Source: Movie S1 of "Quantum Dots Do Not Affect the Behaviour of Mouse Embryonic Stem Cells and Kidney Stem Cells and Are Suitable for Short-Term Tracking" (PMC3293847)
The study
The authors load mouse embryonic stem cells and mouse kidney-derived stem cells (KSCs, a line from neonatal kidney) with quantum dots, fluorescent nanocrystals, and test how the label and the cells behave in culture.

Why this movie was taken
It follows labelled KSCs in ordinary culture, without mitomycin C, the drug used in a companion movie to block division. Cells were incubated for 60 min with 10 nM peptide-coated quantum dots emitting at 655 nm, washed four times and plated on a dish. Red is quantum dot fluorescence (confocal, excited at 543 nm); grey is the transmitted-light (phase contrast) image recorded at the same time. There is one panel. The caption gives 24 h of imaging at 37°C and 5% CO2; the methods give one image every 10 min, but the file has only about 52 distinct frames, so the interval here is uncertain. No clock or scale bar is visible in the two frames checked. White arrows were added by the authors to point out some cells.

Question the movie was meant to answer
What do labelled KSCs, and the quantum dots they carry, do over a day in culture?

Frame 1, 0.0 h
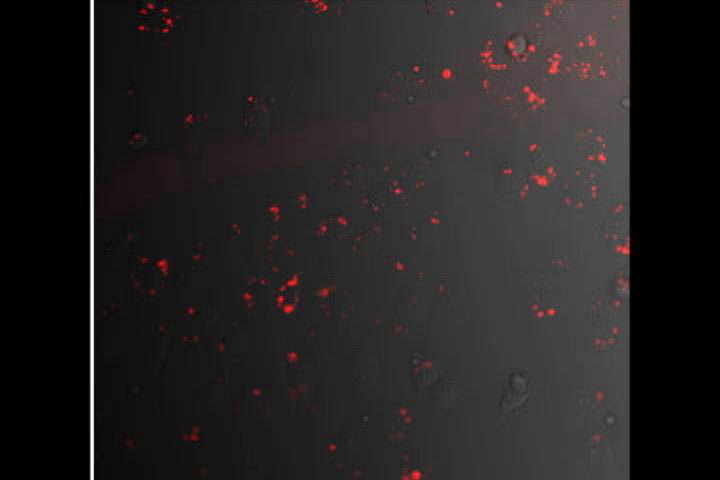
Mouse kidney-derived stem cells have already packed their quantum dots into discrete compartments and are sitting attached to the dish. The fluorescence is in bright puncta rather than spread through the cytoplasm, and several groups form arcs or rings around an unlabelled centre, probably vesicles gathered around a nucleus. In other cells, peptide coats promote binding to the cell surface and endocytosis, and the particles then collect in endosomes and lysosomes. No organelle marker confirms that here.

Most of the cells are probably well spread, since many clusters have almost no visible outline around them in transmitted light, as expected of thin cytoplasm. A few rounded or compact bodies stand out; they could be cells that are loosely attached, entering division or dying, and one frame cannot separate these. Loading is uneven: some cells hold dense clusters, others a few dim spots, and one compact, elongated cell shows almost none.

The cell cannot copy a quantum dot, so the label is a finite store. With division left unblocked, each mitosis should share the vesicles between daughters, perhaps unequally. Vesicle fusion, export, transfer after cell death and loss of fluorescence could also change the pattern. The movie tests whether a cell's label stays with it as it migrates and divides.

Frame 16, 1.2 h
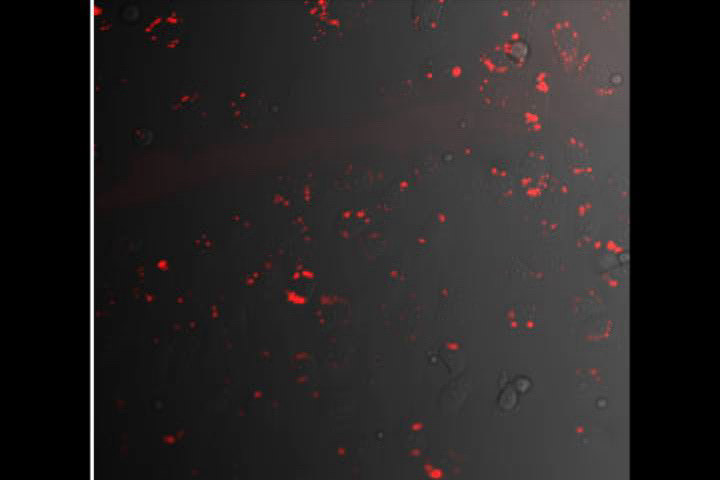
The stem cells are rearranging their quantum dot vesicles while keeping each store together. In the heavily loaded cell with the ring, the puncta gather early into two dense groups on opposite sides of a clear centre and are still there at the end. Motor-driven transport along microtubules, with clustering or fusion of endosomes, probably does this. Vesicles parting before a division could look similar, but no rounding, furrow or separated daughters is visible. A neighbour near the top edge goes from scattered spots to an oval ring around an unlabelled centre, which strengthens the perinuclear reading.

Several groups shift modestly as units, as expected if attached cells creep and carry their label along. No obvious spread of label into unlabelled cells appears.

The compact, nearly unlabelled cell retracts its tapered end and becomes two rounded bodies in contact, one smaller. That could be a division, a large bleb or two cells separating; whether both spread again should help decide.

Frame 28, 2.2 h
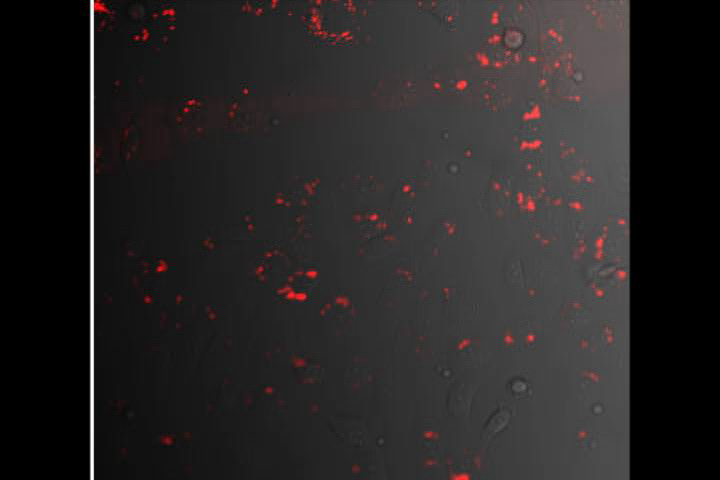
The stem cells are still spreading and creeping, and their quantum dot stores travel with them. The compact, nearly unlabelled cell separates from its smaller partner, stays rounded for a time, then stretches into a spindle with a long tail, probably by actin-driven protrusion and new adhesion to the dish. Its partner stays round. This argues against a bleb that was drawn back in, and gives little support to an ordinary division, since sister cells usually respread together; a loosely attached or dying cell is as likely.

Several labelled groups in the upper right shift the same way while the heavily loaded ring cell barely moves, so this looks like local migration rather than stage drift alone. Two dense clusters there flatten into facing bars across a clear gap, which could flank one nucleus or belong to two neighbouring cells; no furrow shows which.

Vesicle arrangement is reversible: one cell at the top opens its puncta into a broad arc, and the oval ring noted earlier loosens into scattered spots.

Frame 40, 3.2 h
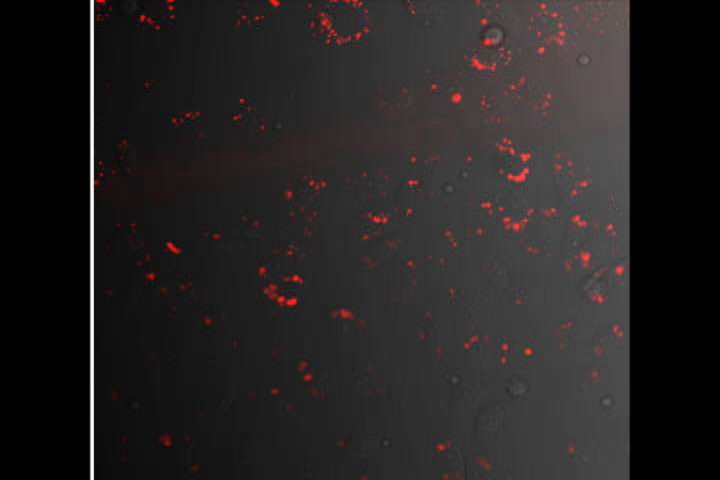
The stem cells are mostly drawing their quantum dot vesicles into arcs around clear centres. The two facing bars in the upper right become one C-shaped chain by 2.7 h, linked along one side of the gap, and the arc is still there at 3.2 h. This favours one cell with vesicles bending around its nucleus over two neighbours or a division. The cell at the top closes its broad arc into a nearly complete ring, and the group beside the round body gathers into a crescent. Dynein-driven transport toward the microtubule-organising centre probably keeps vesicles near the nucleus, while its shape moulds the arc.

The nearly unlabelled spindle cell loses its strong outline by 2.7 h. A broad, faint cell lies near its former position, so it has probably flattened onto the dish, although a neighbour creeping in could look the same. Its former partner stays round, further weakening the sister-cell reading.

No division is visible, and most label remains in recognisable groups.

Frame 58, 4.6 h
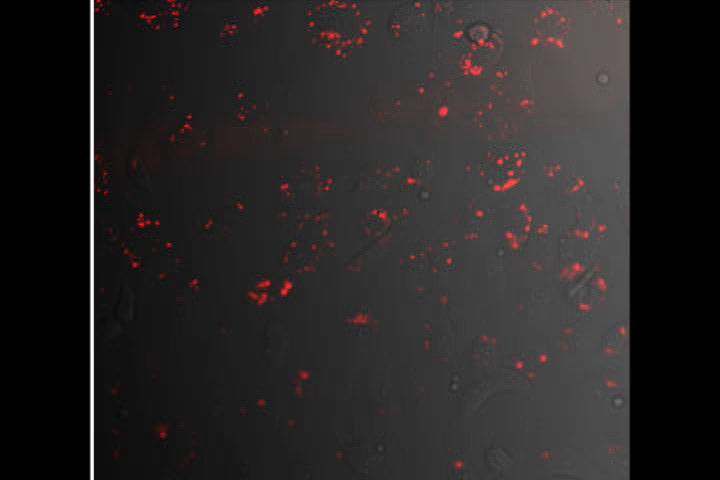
The unlabelled round body in the lower right is spreading onto the dish. It becomes lens-shaped by 3.6 h, then a broad cell with a curved edge, probably a lamella driven by actin, while the flattened cell beside it creeps away. If this is the earlier partner, my statement that it stayed round no longer holds: it is viable, and a division in which one daughter respreads late is more plausible again, though still unproven.

Labelled cells keep reshaping their vesicle groups. In the upper-right cell, one side of the C-shaped chain breaks into separate puncta, one in the former clear centre, while the bar opposite stays compact. The cell below opens its crescent into a long, side-facing arc. Clustering therefore looks reversible, as expected of transport and transient contacts rather than complete fusion.

The heavily loaded cell near the middle closes its chain into a U, then parts it into two clusters by 4.6 h. That could precede division, but no rounding or furrow is visible.

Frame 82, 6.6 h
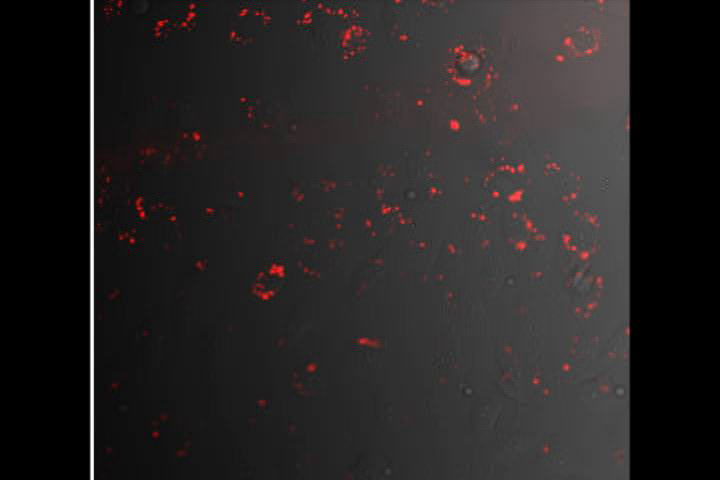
The heavily loaded cell near the middle re-forms its ring rather than dividing: its two vesicle clusters link into an arc by 5.3 h and close around an oval clear centre by 6.2 h. This counts against the pre-division reading I left open and fits vesicles shuttling around one nucleus, probably on microtubules.

At the top, the broad ring does part. Its lower puncta draw away as a group and by 6.6 h form a small ring with its own clear centre, leaving an arc behind. Two overlapping cells could be moving apart, in which case my single-cell reading was wrong, or one cell could have divided between frames. No rounding or furrow is visible, so overlap seems at least as likely.

The round body in the upper right moves over the adjacent labelled cell, and puncta border it by 6.6 h. It may be a loose cell on top, engulfed material or part of a rounding cell.

The unlabelled cell in the lower right narrows to a tapered shape, probably retracting its lamella as it migrates, then becomes hard to see.

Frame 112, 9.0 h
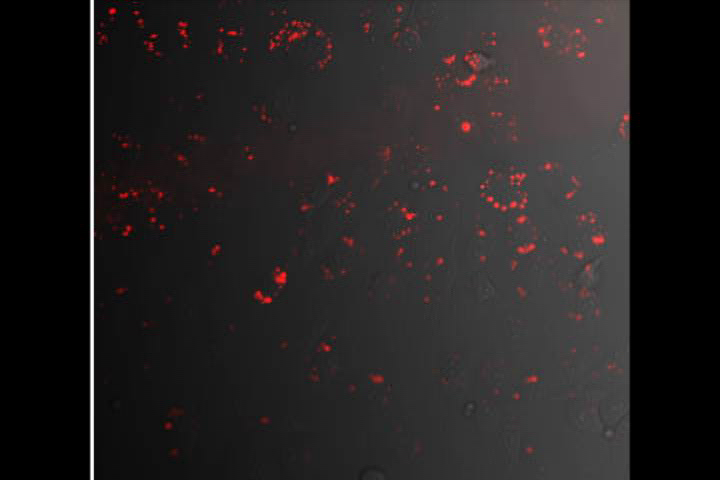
The stem cells keep reshaping single vesicle stores, and no completed division appears. In the upper-right labelled cell, the two dense bars draw together into an uneven clump by 8.2 h, then open into a ring of separate puncta around a clear centre by 9.0 h. This strengthens the one-nucleus reading and suggests that much of the earlier bar was touching vesicles, since fully fused ones would not part so readily. Microtubule motors probably drive the spreading.

At the lower edge, an unlabelled cell pulls in its margins: a faint, flat cell at 7.1 h is a sharply outlined angular body with short tethers at 7.5 h and a ball by 8.5 h. Contraction and loss of adhesion, perhaps before mitosis, would do this, but the ball is sliding out of view at 9.0 h and no pair is seen.

At the top, the small ring rejoins the arc by 7.8 h and leaves one broad arc by 9.0 h, so division there now looks unlikely; two cells overlapping again remains possible.

The round body near the top right turns angular, rounds up and becomes irregular again, so it is probably a live cell moving over its neighbour. Puncta coincide with it from 8.2 h, but overlap could explain this as well as uptake.

The heavily loaded middle cell opens its ring into two thinly linked clusters, as before.

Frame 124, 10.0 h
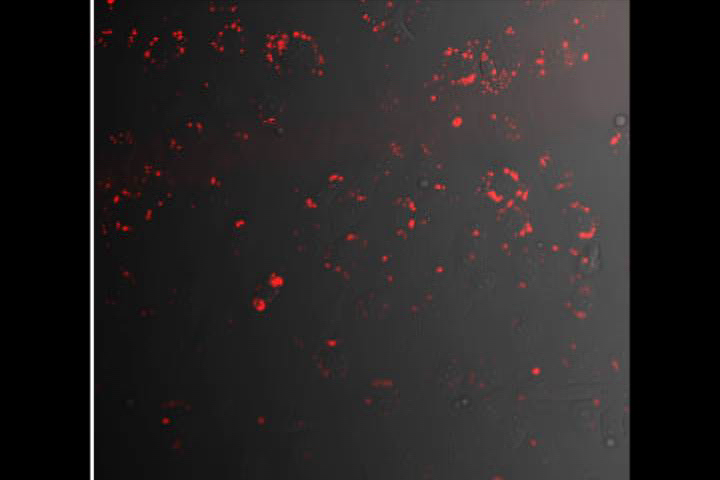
The round body in the upper right has probably settled and spread as a labelled cell. It rounds into a compact, dark-rimmed ball with puncta over it at 9.5 h. By 10.0 h the ball is gone, and in its place many fine puncta fan out beside a clear oval outline, probably a nucleus. Flattening would bring crowded vesicles into the focal plane, so these puncta more likely belong to that cell than to the neighbour it overlapped, as I allowed earlier. It could also have broken up and left its vesicles behind; whether the patch keeps moving as a unit should tell. Its long rounded period argues against mitosis.

The ring cell below gathers its beads into short, thick bars around a smaller clear centre, so clustering again reverses. Its lower neighbour draws close until their vesicle groups nearly touch, yet the two remain distinguishable, with no obvious exchange of label. The heavily loaded middle cell compacts its label into two rounded clusters at opposite ends of a clear centre, without visible rounding or a furrow.

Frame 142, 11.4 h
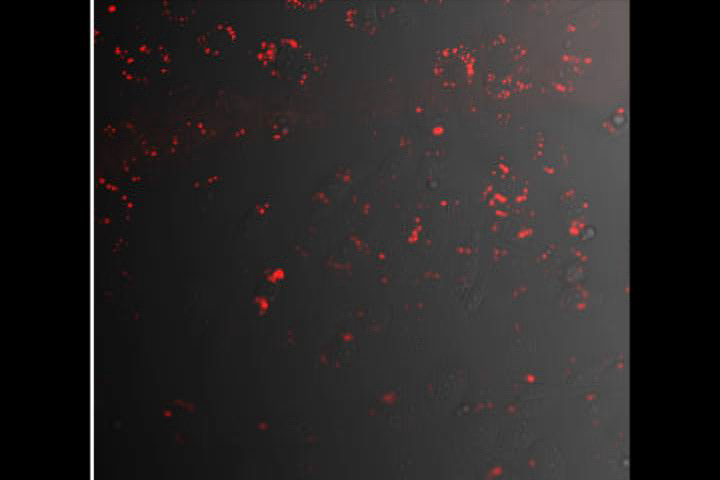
The labelled cell that settled in the upper right is now probably well spread beside its neighbour. Its fine puncta move as one group away from the neighbour's, and by 11.4 h each set borders its own clear centre. This supports two live, overlapping cells over my alternative of a broken cell leaving vesicles behind. Its puncta also look fewer and coarser, so its endosomes may be clustering or fusing, although a focus shift could contribute.

Vesicle crowding varies from cell to cell: the ring cell below stacks short bars along one side, while its lower neighbour collapses most of its arc into one clump by 10.5 h and keeps it there. Motors probably gather vesicles on one side of the nucleus.

At the right, an elongated unlabelled body gives way by 10.5 h to a small round body and a paler, larger one below. Division, blebbing or two separating cells could explain this. The heavily loaded middle cell keeps two clusters at nearly constant spacing, which gives no support to division.

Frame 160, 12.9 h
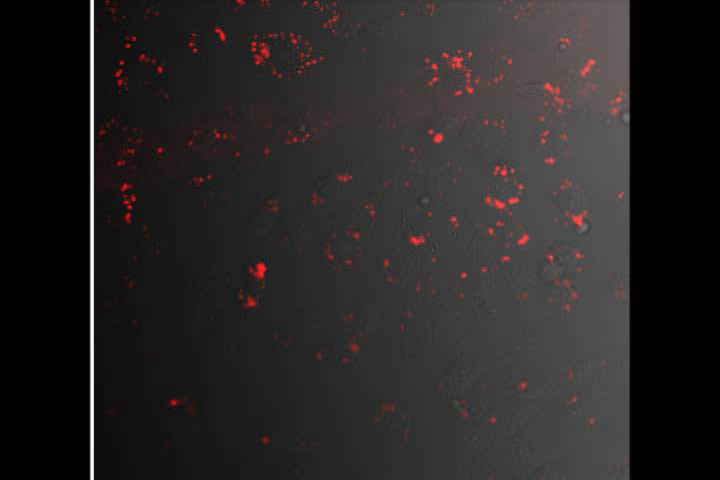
The stem cells are again gathering and spreading their vesicle stores, each at its own pace. In the upper-right ring cell, the stacked bars line up along its lower side by 11.9 h, and beads and short bars then border one rounded clear centre through 12.9 h, as expected of transport around a nucleus. The cell near the top does the reverse of collapsing: its two side groups join by 12.9 h into a beaded ring with one pointed end, probably because it is elongating.

The overlapping pair loses its neat arrangement. Much of the fainter cell's lower arc strings out toward the cell beside it by 11.9 h, leaving a dim arc. The puncta may belong to a third, overlapping cell; transfer cannot be concluded.

At the right, the pale round body broadens, with puncta along its edge, so it is probably spreading. The small body stays round beside a labelled cluster, which gives little support to division. The heavily loaded middle cell again keeps two clusters.

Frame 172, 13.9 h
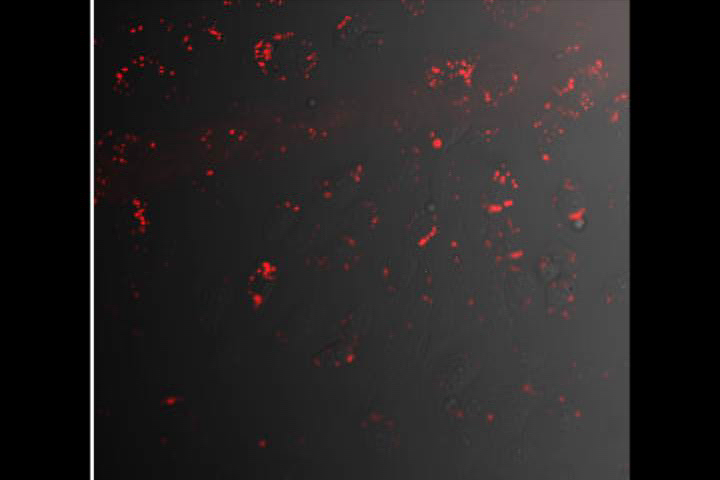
The stem cells keep remodelling their vesicle stores around clear centres, and no division is evident. In the upper-right ring cell, the lower beads draw into one thick bar by 13.4 h, which parts into two short bars by 13.9 h while the opposite beads stay separate. Reversal this quick fits vesicles touching and sliding along microtubules better than fusion.

Other cells differ in timing. The dense cell above it folds its U-shaped group into a compact cap, while its fainter partner keeps its own group, so their stores have not merged. In the upper left, two sets of puncta join into one arc, probably around a single nucleus. The beaded ring near the top loses its pointed end and gathers puncta on opposite sides, so that elongation did not last.

At the right, the pale body I described as spreading now looks like a small round body above a granular oval outline bordered by puncta. Two overlapping cells seem likelier than division, since no furrow is visible.

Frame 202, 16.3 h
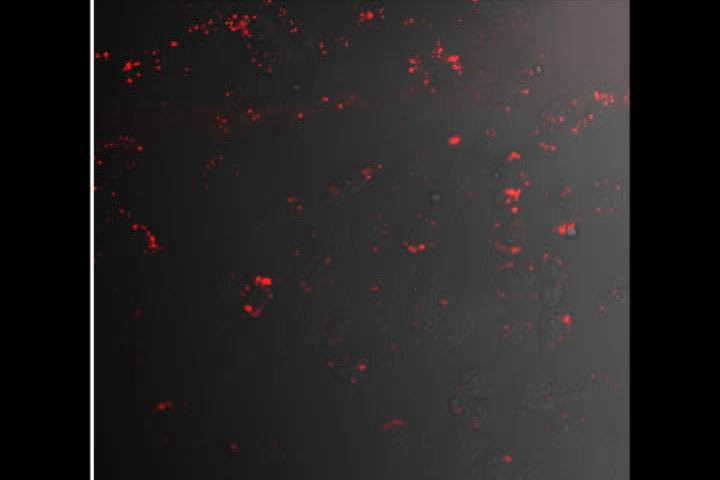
A labelled stem cell near the top has probably divided, the strongest case so far. Its beaded ring is still open at 14.7 h. By 15.1 h it has collapsed into a compact, blurred patch, and by 15.5 h two rounded, strongly outlined bodies lie side by side there, each carrying puncta. Both outlines are lost by 15.9 h, as expected if daughters quickly flatten back onto the dish. Label in this area falls to about a fifth of the ring's earlier value while the bodies are round and only partly returns afterwards. Rounding would lift vesicles out of the focal plane, which could explain the dimming, and vesicles moving off with spreading daughters could explain the incomplete return. No spindle or furrow is resolved, so two overlapping cells rounding together remains possible. Other labelled cells crowd in afterwards, so I cannot say how evenly the vesicles were shared.

Elsewhere, vesicles rearrange without division. The heavily loaded middle cell links its two clusters into a ring around a clear centre, again arguing for one nucleus. The upper-right ring cell keeps its separated beads until 15.9 h, then appears as a narrow column. The cell or its nucleus may have narrowed or turned, but label across the whole view is about a fifth dimmer at 16.3 h than in the image before, so some beads may simply have left the focal plane.

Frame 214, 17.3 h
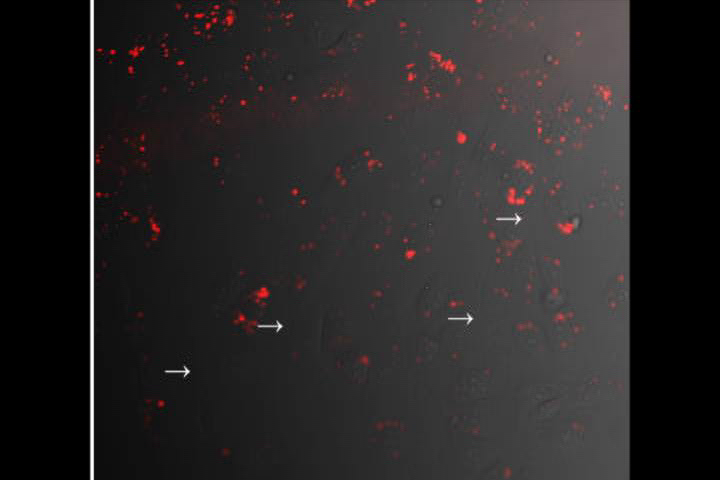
The stem cells are mostly reopening vesicle groups around clear centres. In the upper-right ring cell, the narrow column separates into an upper bar and a lower cluster by 16.8 h, as label over the whole view returns to nearly its earlier brightness. By 17.3 h the lower cluster is a U facing a looser arc. The narrowing was therefore brief and may have been largely a focus shift, although a turn or squeeze of the nucleus is possible. The heavily loaded middle cell again opens its ring into two clusters, the lower one fraying, with no furrow.

The cell below the ring cell pulls its chain into a dim, blurred patch by 17.3 h. This resembles the collapse before the suspected division, but loss of focus or flattening could look the same; a pair of rounded bodies next would support mitosis.

Near the top, around the suspected division, bright puncta gather on the upper-left side while dimmer ones lie scattered below and to the right. They could be two daughters with unequal shares, but neighbouring labelled cells mix with both groups and neither can be traced back to one rounded body, so sharing stays unresolved. The authors' arrows now mark several sites, including beside the ring and middle cells, but do not themselves show division.

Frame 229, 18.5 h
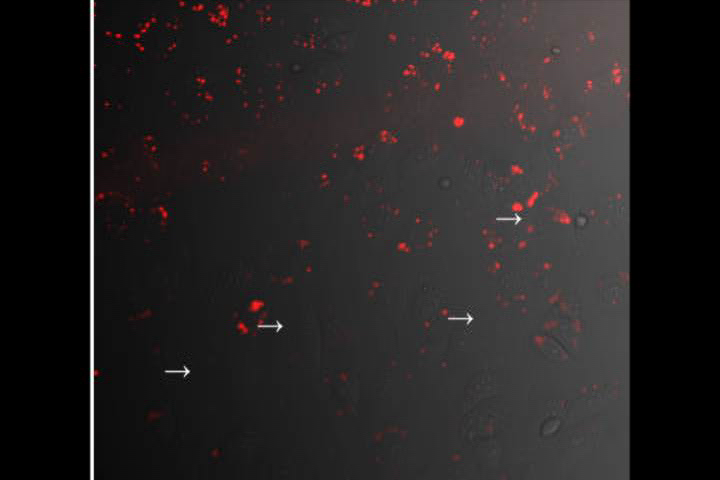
Most stem cells keep reshaping their vesicle stores, and there may be a second division at the lower left. There, two faint rounded bodies lie side by side at 18.1 h, with dim puncta mainly beside one, and both have lost their outlines by 18.5 h. That is what a rounded mother cell and quickly flattening daughters would give, perhaps with unequal sharing of label, but I see no furrow, and two cells briefly rounding is possible.

The cell below the ring cell reopens its blurred patch into a dim arc by 17.5 h, then a loose ring, with no paired bodies. Its collapse was therefore probably a focus shift or a brief gathering, not mitosis.

The ring cell draws its beads into a few compact clumps, likely by transport and clustering, possibly with some fusion. The cell near the top reopens its ring around one centre. An unlabelled cell at the lower right shortens into a strongly outlined lens, as in retraction or early rounding.

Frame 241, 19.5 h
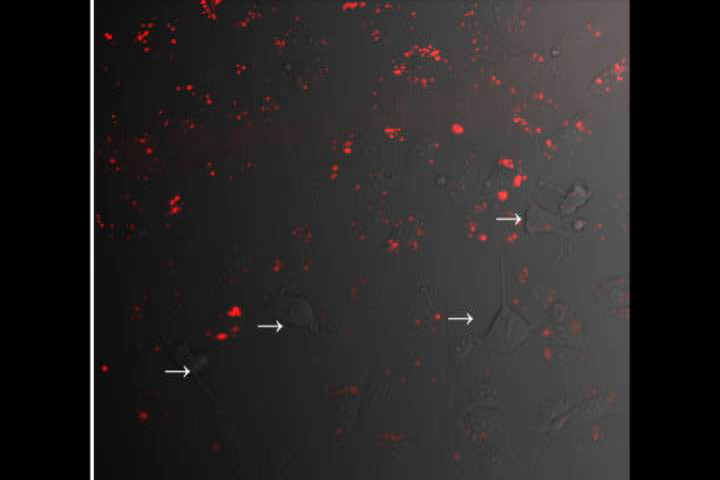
Several poorly labelled stem cells are probably pulling in their thin margins and thickening. At all four arrowed sites, strongly outlined bodies appear where almost none were visible at 18.5 h. Near the middle and at the lower left, curved edges come first, at 19.0 h; by 19.5 h the lower-left cell is small with a long tail, and a triangular cell at centre right trails one thin process. Actomyosin contraction, with some adhesions still holding, would leave such strands. Migration, pre-mitotic rounding, stress or a change of state could each drive it, and newly arriving cells are possible; a focus shift alone would not easily give this branching.

The cell beside the ring cell forms several arms next to a compact, granular body. Its bright puncta at 19.0 h are mostly gone by 19.5 h, perhaps lifted out of focus; loss is unproven.

The lower-right lens lengthens again, arguing against the early rounding I suggested. The top cell opens its vesicles into a wide ring, while the heavily loaded middle cell keeps two main clusters.

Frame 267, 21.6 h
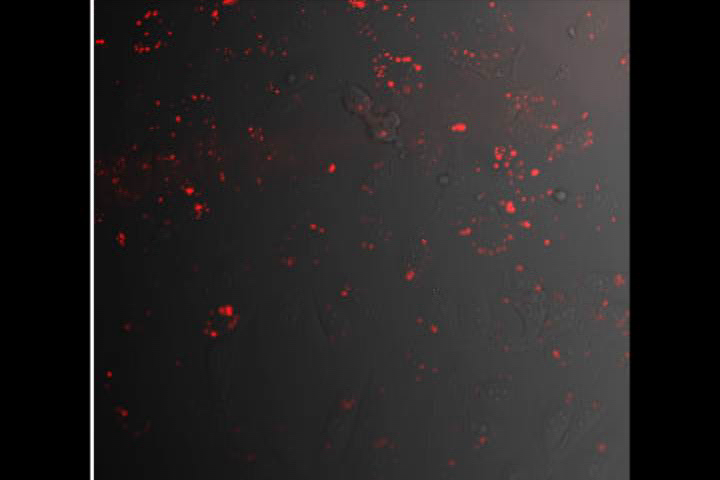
Several stem cells are now probably dividing, and two labelled ones give the clearest evidence so far. In the upper right, a cell has rounded up by 20.2 h and by 20.5 h is a pinched pair of lobes with puncta in both; one flattens by 21.2 h, the other by 21.6 h. Left of centre near the top, a narrow cell at 21.2 h becomes two joined lobes at 21.6 h, again with puncta in each. Actomyosin ring contraction would pinch them this way, passing vesicles to both daughters, though equal shares cannot be judged.

This favours pre-mitotic rounding for the retracting arrowed cells, whose thin strands were then probably retraction fibres, although cells that lose adhesion in interphase also round up and form such fibres [PMC10165398]. Near the middle, two separate bodies appear at 20.2 h; at centre right, a ball and several blebbed bodies do; at the lower left, one ball sits on a strand. All have largely flattened by 20.5 h, which argues against death. The arrowed cell beside the ring cell flattens too, and its puncta return by 20.2 h to nearly their brightness at 19.0 h, so they had been lifted out of focus rather than lost.

The upper-right ring cell loosens its clumps into fine puncta around a clear centre, weakening the fusion I suggested.

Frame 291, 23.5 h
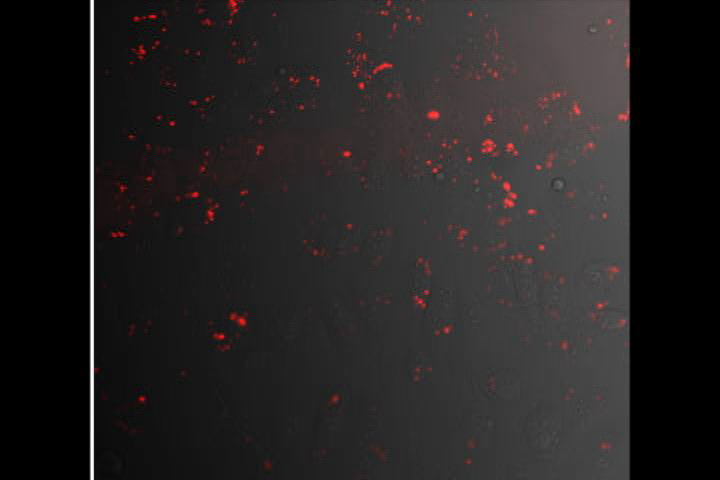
The pinched cell near the top has probably finished dividing. One lobe loses its outline by 22.2 h while the other becomes a tapered, faint cell, and both have flattened into the surrounding layer by 22.5 h. Such prompt respreading supports live daughters rather than blebbing or death. Puncta persist nearby, but neighbouring label is too close to assign shares to each daughter.

Elsewhere, vesicles gather without division. The top ring cell keeps its open ring until 22.5 h, then crowds fine puncta on one side and draws others into a curved bar, probably abutting vesicles lined up by microtubule transport; fusion is possible. The upper-right cell's fine puncta condense into clumps, while beads below them line up in a chain by 22.5 h and then bunch together. The heavily loaded middle cell goes from ring to arc to two clusters again, with no visible division.

Nearly a day after imaging began, the label that remains is still mostly punctate, so it is still held in vesicles. The total in view, however, is more than a quarter below its level at 9–13 h. Cells leaving the field, vesicles leaving the focal plane, export and dimming could each contribute, and division alone would only share the label out.

